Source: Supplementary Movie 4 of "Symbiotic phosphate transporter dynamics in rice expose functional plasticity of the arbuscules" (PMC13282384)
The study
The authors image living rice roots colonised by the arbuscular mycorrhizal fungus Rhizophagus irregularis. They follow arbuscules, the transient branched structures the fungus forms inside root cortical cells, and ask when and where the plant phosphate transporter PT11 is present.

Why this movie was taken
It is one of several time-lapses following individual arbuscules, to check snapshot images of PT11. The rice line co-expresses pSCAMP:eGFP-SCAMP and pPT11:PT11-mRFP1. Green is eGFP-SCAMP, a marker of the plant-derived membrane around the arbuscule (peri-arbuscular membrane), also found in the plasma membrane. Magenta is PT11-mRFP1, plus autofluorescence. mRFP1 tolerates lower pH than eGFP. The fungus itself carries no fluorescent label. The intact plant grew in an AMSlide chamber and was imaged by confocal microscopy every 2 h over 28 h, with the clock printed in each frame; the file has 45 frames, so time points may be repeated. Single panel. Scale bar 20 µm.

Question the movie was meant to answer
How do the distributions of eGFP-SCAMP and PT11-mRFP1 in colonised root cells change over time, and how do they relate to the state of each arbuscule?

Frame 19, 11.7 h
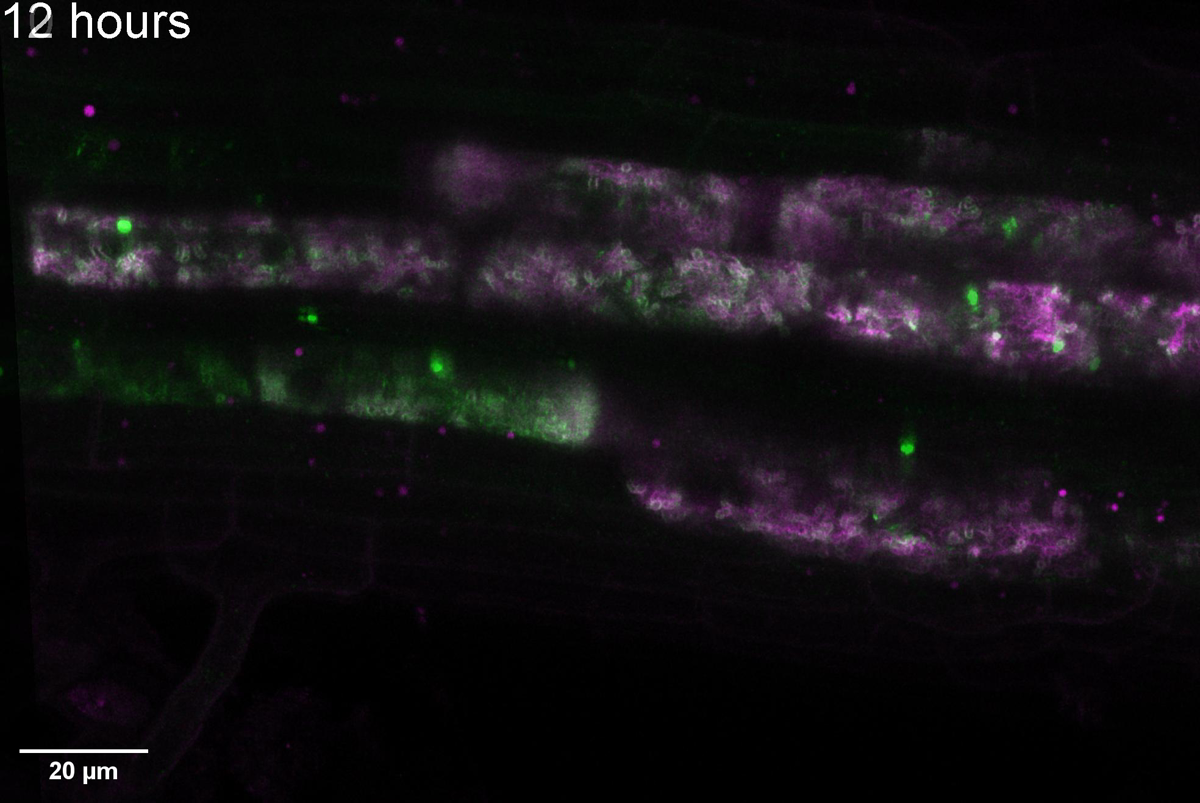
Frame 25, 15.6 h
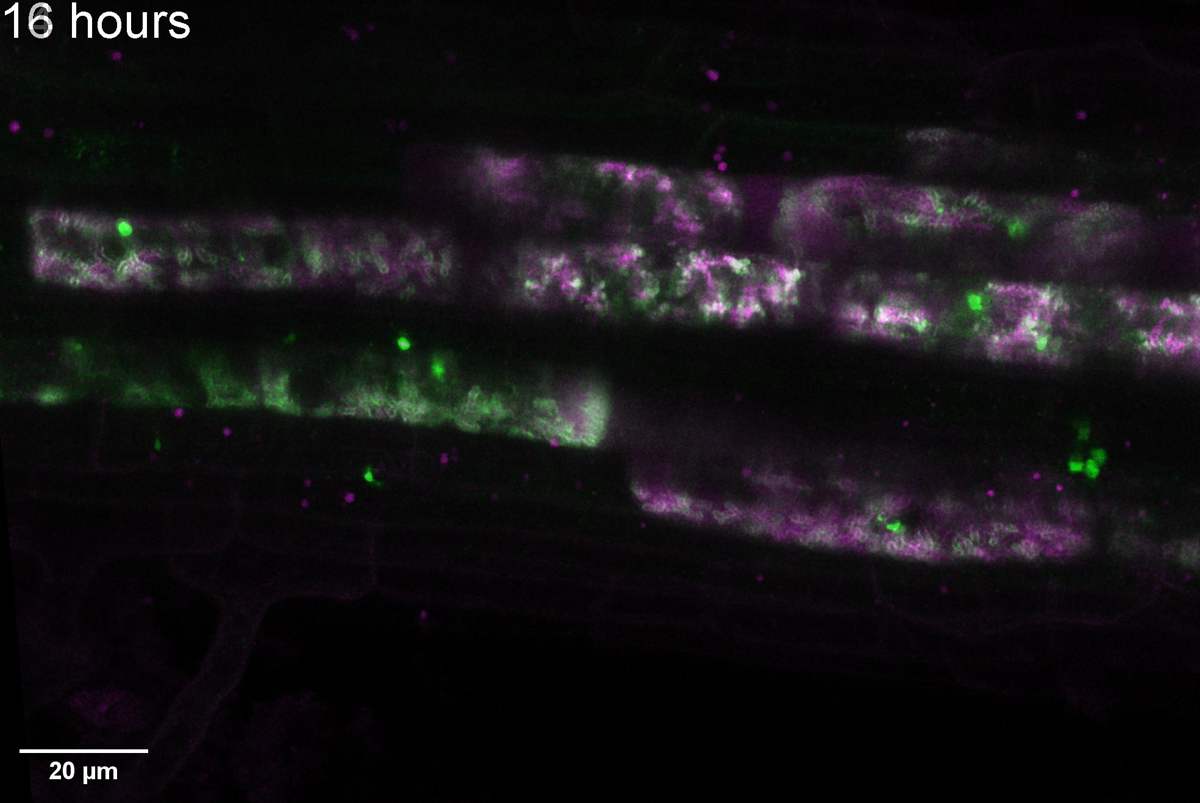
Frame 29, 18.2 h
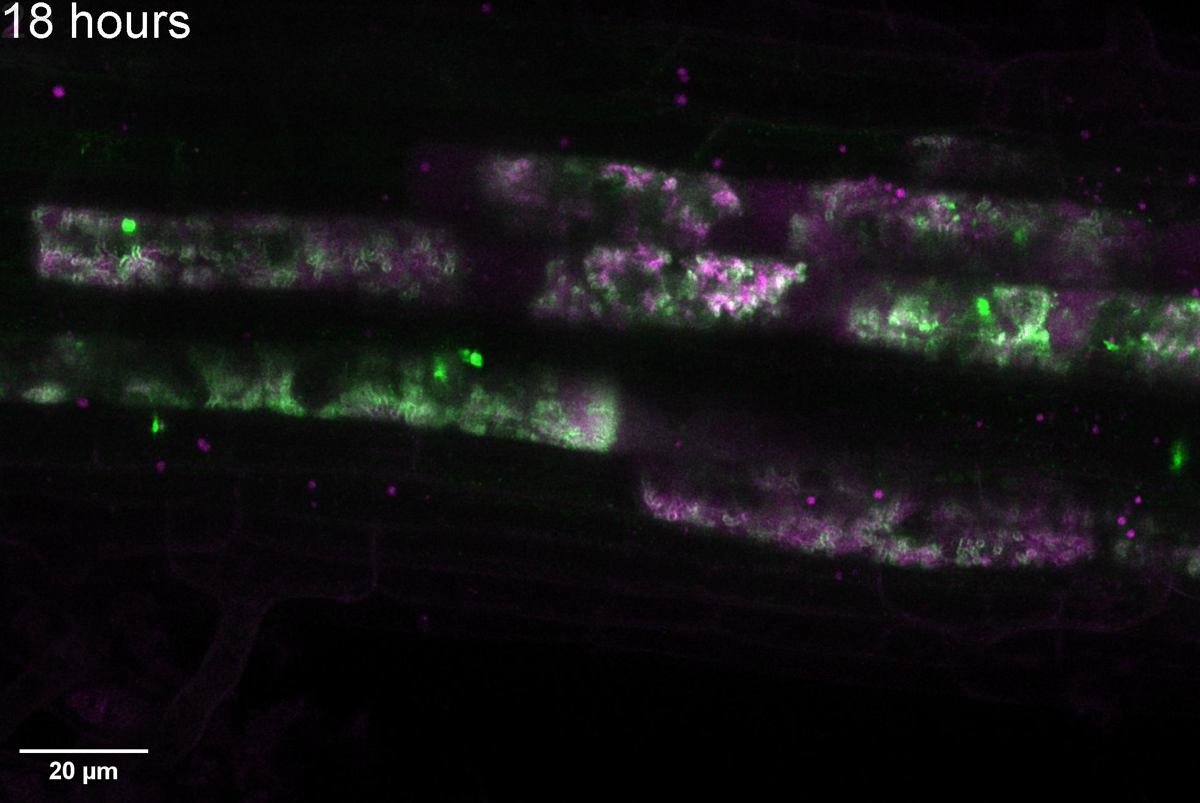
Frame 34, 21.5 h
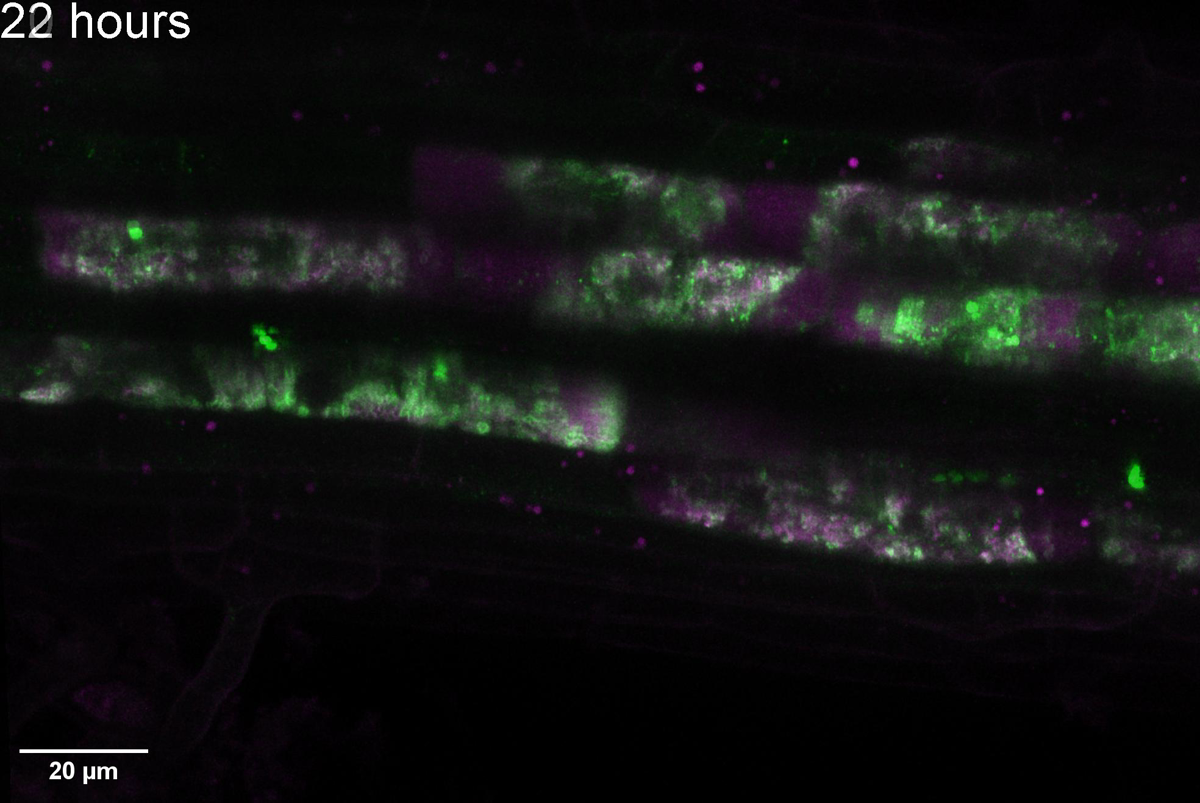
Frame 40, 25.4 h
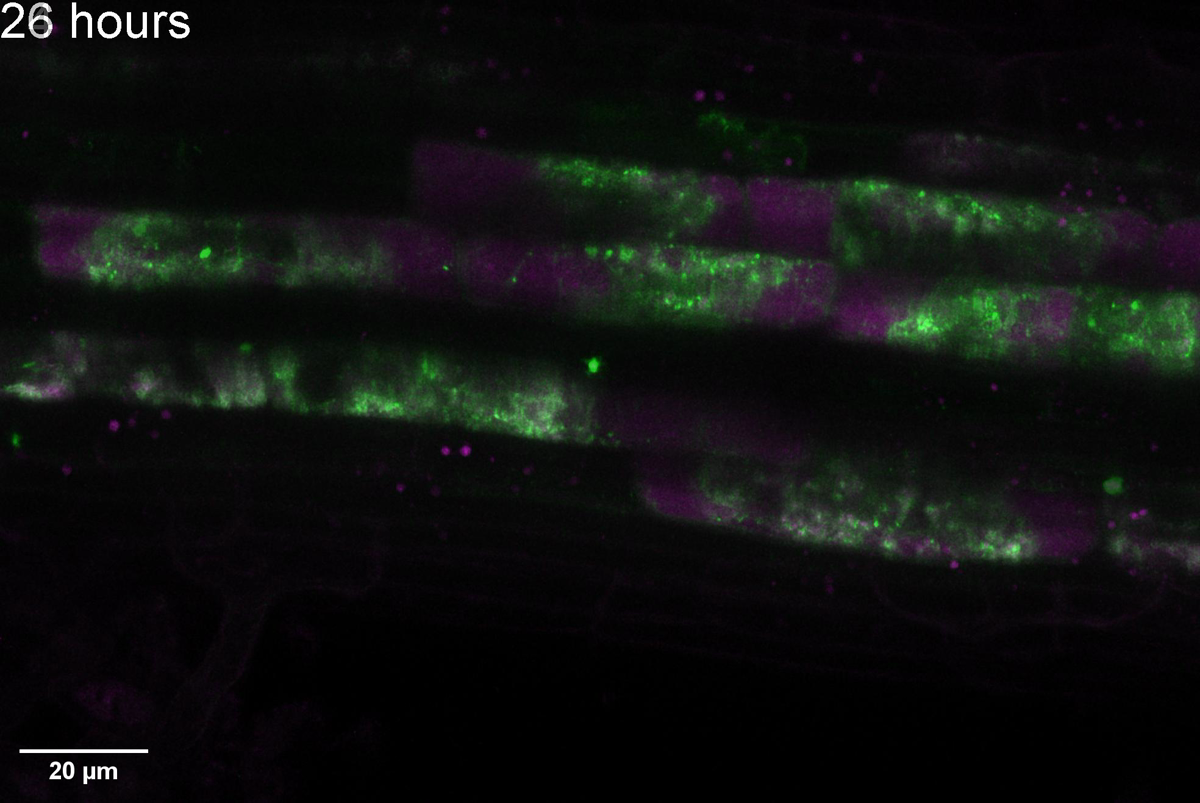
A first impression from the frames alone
One arbuscule keeps PT11 concentrated at one end for about 14 h, stays SCAMP-rich elsewhere and starts collapsing from the PT11-rich end. Seen: from 10-12 h PT11 is concentrated at the far end of this cell while the rest stays SCAMP-dominant. The pattern holds until about 24 h, then that end dims and retracts by 26-28 h. Other arbuscules become PT11-rich across most of their area. Inference: a barrier or local delivery may create a stable PT11 domain inside one peri-arbuscular membrane, and collapse may start where PT11-rich, older or more mature branches lie. This bears on whether PT11 timing is set per cell or per branch.

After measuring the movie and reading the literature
One arbuscule end bright in both membrane markers
In one rice root cell, one end of the fungal structure stayed brightest for the phosphate transporter for about 14 hours and then shrank first, but the other plant membrane marker was brightest there too, and in other cells the end with more transporter did not reliably shrink first.

The tests that would settle this, a z-stack, a fungal label and photobleaching across the bright end, cannot be run on these projected movies. What follows is therefore about where the two markers lie, not why.

An arbuscule is wrapped by a plant membrane that carries PT11 on its fine branches. The first reader saw one arbuscule in Movie 4 keep PT11 at one end and then collapse from there. That is largely right. From about 10 to 24 h the right end of arbuscule vi holds roughly twice the PT11 of its middle, and it is the first part to fade, retracting about 13 um by 28 h. But SCAMP also peaks at that end; the ratio differs only about 1.6-fold, and PT11 is present throughout.

Three of 14 arbuscules measured have an end with at least 1.8 times the central PT11: this one and one each in Movies 2 and 3. SCAMP is raised in all three, the ratio clearly in only this one. The simplest reading is an end with densely packed fine branches. The extra red in vi may be depth, projection, vacuolar haze or a modest real PT11 bias. In Movie 3 the bright cap stops well short of a visible transverse wall. In Movie 4 a magenta compartment beyond the end suggests the same, but I infer that from its shape.

Branch age does not explain the pattern cleanly. The bright end was reached late, yet so was the dim left end. By half-maximal SCAMP the bright end filled earlier than several middle positions. PT11 reaches half-maximum at 10.4-11.7 h in 16 of 19 positions, about one 2 h sampling step, so its timing in this one arbuscule looks shared along its length. Onset still runs slightly from right to left.

Does collapse begin where PT11 is richest? By amount, 6 of 14 agree, or 7 once the neighbour's signal is excluded from vi. By ratio, 10 of 14 agree, or 7 of 9 reliable cases, which leans toward the reader's idea, but the rank correlation is near zero. I call the amount rule unsupported and the ratio rule undecided. A barrier or local delivery is untested.

The paper reports fine-branch PT11, tip-rich SCAMP and retraction from the cell edge, labels this arbuscule vi in Fig. S9B, and shows an end-bright arbuscule in Fig. S8 iv without comment. I found no account of end polarity, though parts of the text were only keyword-searched.

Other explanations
1. Optical effect alone (end tilted deeper so green is lost more than red, separate-channel maximum projection, out-of-focus vacuolar red): 0.2. For: haze around and beyond the end and a magenta patch inside it. Against: both channels rise 1.5-2.3-fold, too much for a pool of 20-25 units. Depth could not be tested.
2. True PT11 domain by local delivery or a barrier: 0.15. For: the ratio excess in vi lasts about 14 h. Against: graded border, PT11 throughout, contrast largely shared by SCAMP; ratio excess in only 1 of 3 capped arbuscules. Mobility untested.
3. Two cells or a wall at the PT11 border: 0.05. No wall seen in averaged frames.
4. Collapse starts at the PT11-rich end (a separate claim): by PT11 amount, 6 of 14 as scored. Vi itself is scored as a disagreement because its left end includes the neighbouring cell; direct edge tracking makes it agree, giving 7 of 14. Without the five unreliable or barely retracting cases (vi, 3A, 3B, 6A, 6C) it is 4 of 9. By magenta/green ratio, 10 of 14, or 7 of 9 of the reliable ones, which leans toward the rule, but rank correlation is -0.07 (p=0.82). So the amount rule is unsupported and the ratio rule undecided, about 0.15.
5. Older or more mature branches fail first: undecided. The end was reached late but filled to half its SCAMP no later than the middle.
6. Bleaching or drift as the cause: unlikely; neighbouring bands stay bright as the end retracts.

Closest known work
PMC13282384 (opened; source, and the only paper opened): same fine-branch PT11, tip-rich SCAMP, retraction and vacuolar mRFP1. Left as new: an end cap raised in both markers in 3 of 14 arbuscules, and near-simultaneous PT11 onset along one arbuscule.
PMC8488203 (not opened; search opening only): polyphosphate differs between trunk-near and other fine-branch modules in Lotus; within-arbuscule heterogeneity, but a different molecule.
PMC13237562 (not opened): transcriptional heterogeneity between cells with similar arbuscules.
PMC13655796 (not opened): review of PT4/PT11.
Earlier rice SCAMP/PT11 imaging by Kobae and colleagues, cited by the source, was not found in the searches, so it is unchecked.

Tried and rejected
Late arrival as the cause of the cap: dropped, because both ends of vi arrived late and only one is PT11-rich. My earlier statement that the end is simply the youngest part: dropped, because half-maximum SCAMP gives the opposite order against several middle bins. Wall search: none at the PT11 border; an early line near x 570 could not be assigned to this cell. Collapse rule: hand-placed axes and a 35% threshold make vi left, 3A left and 3B left unreliable, and 6A and 6C barely retract at the chosen frames; the measure does detect visible retraction (0.32 at Movie 2 A right, 0.24 at iv left). Arrival order was not quantified in other arbuscules, and partial filling of the cell was checked closely only in vi and 3 A. Movie 1 was not opened because it lacks PT11.

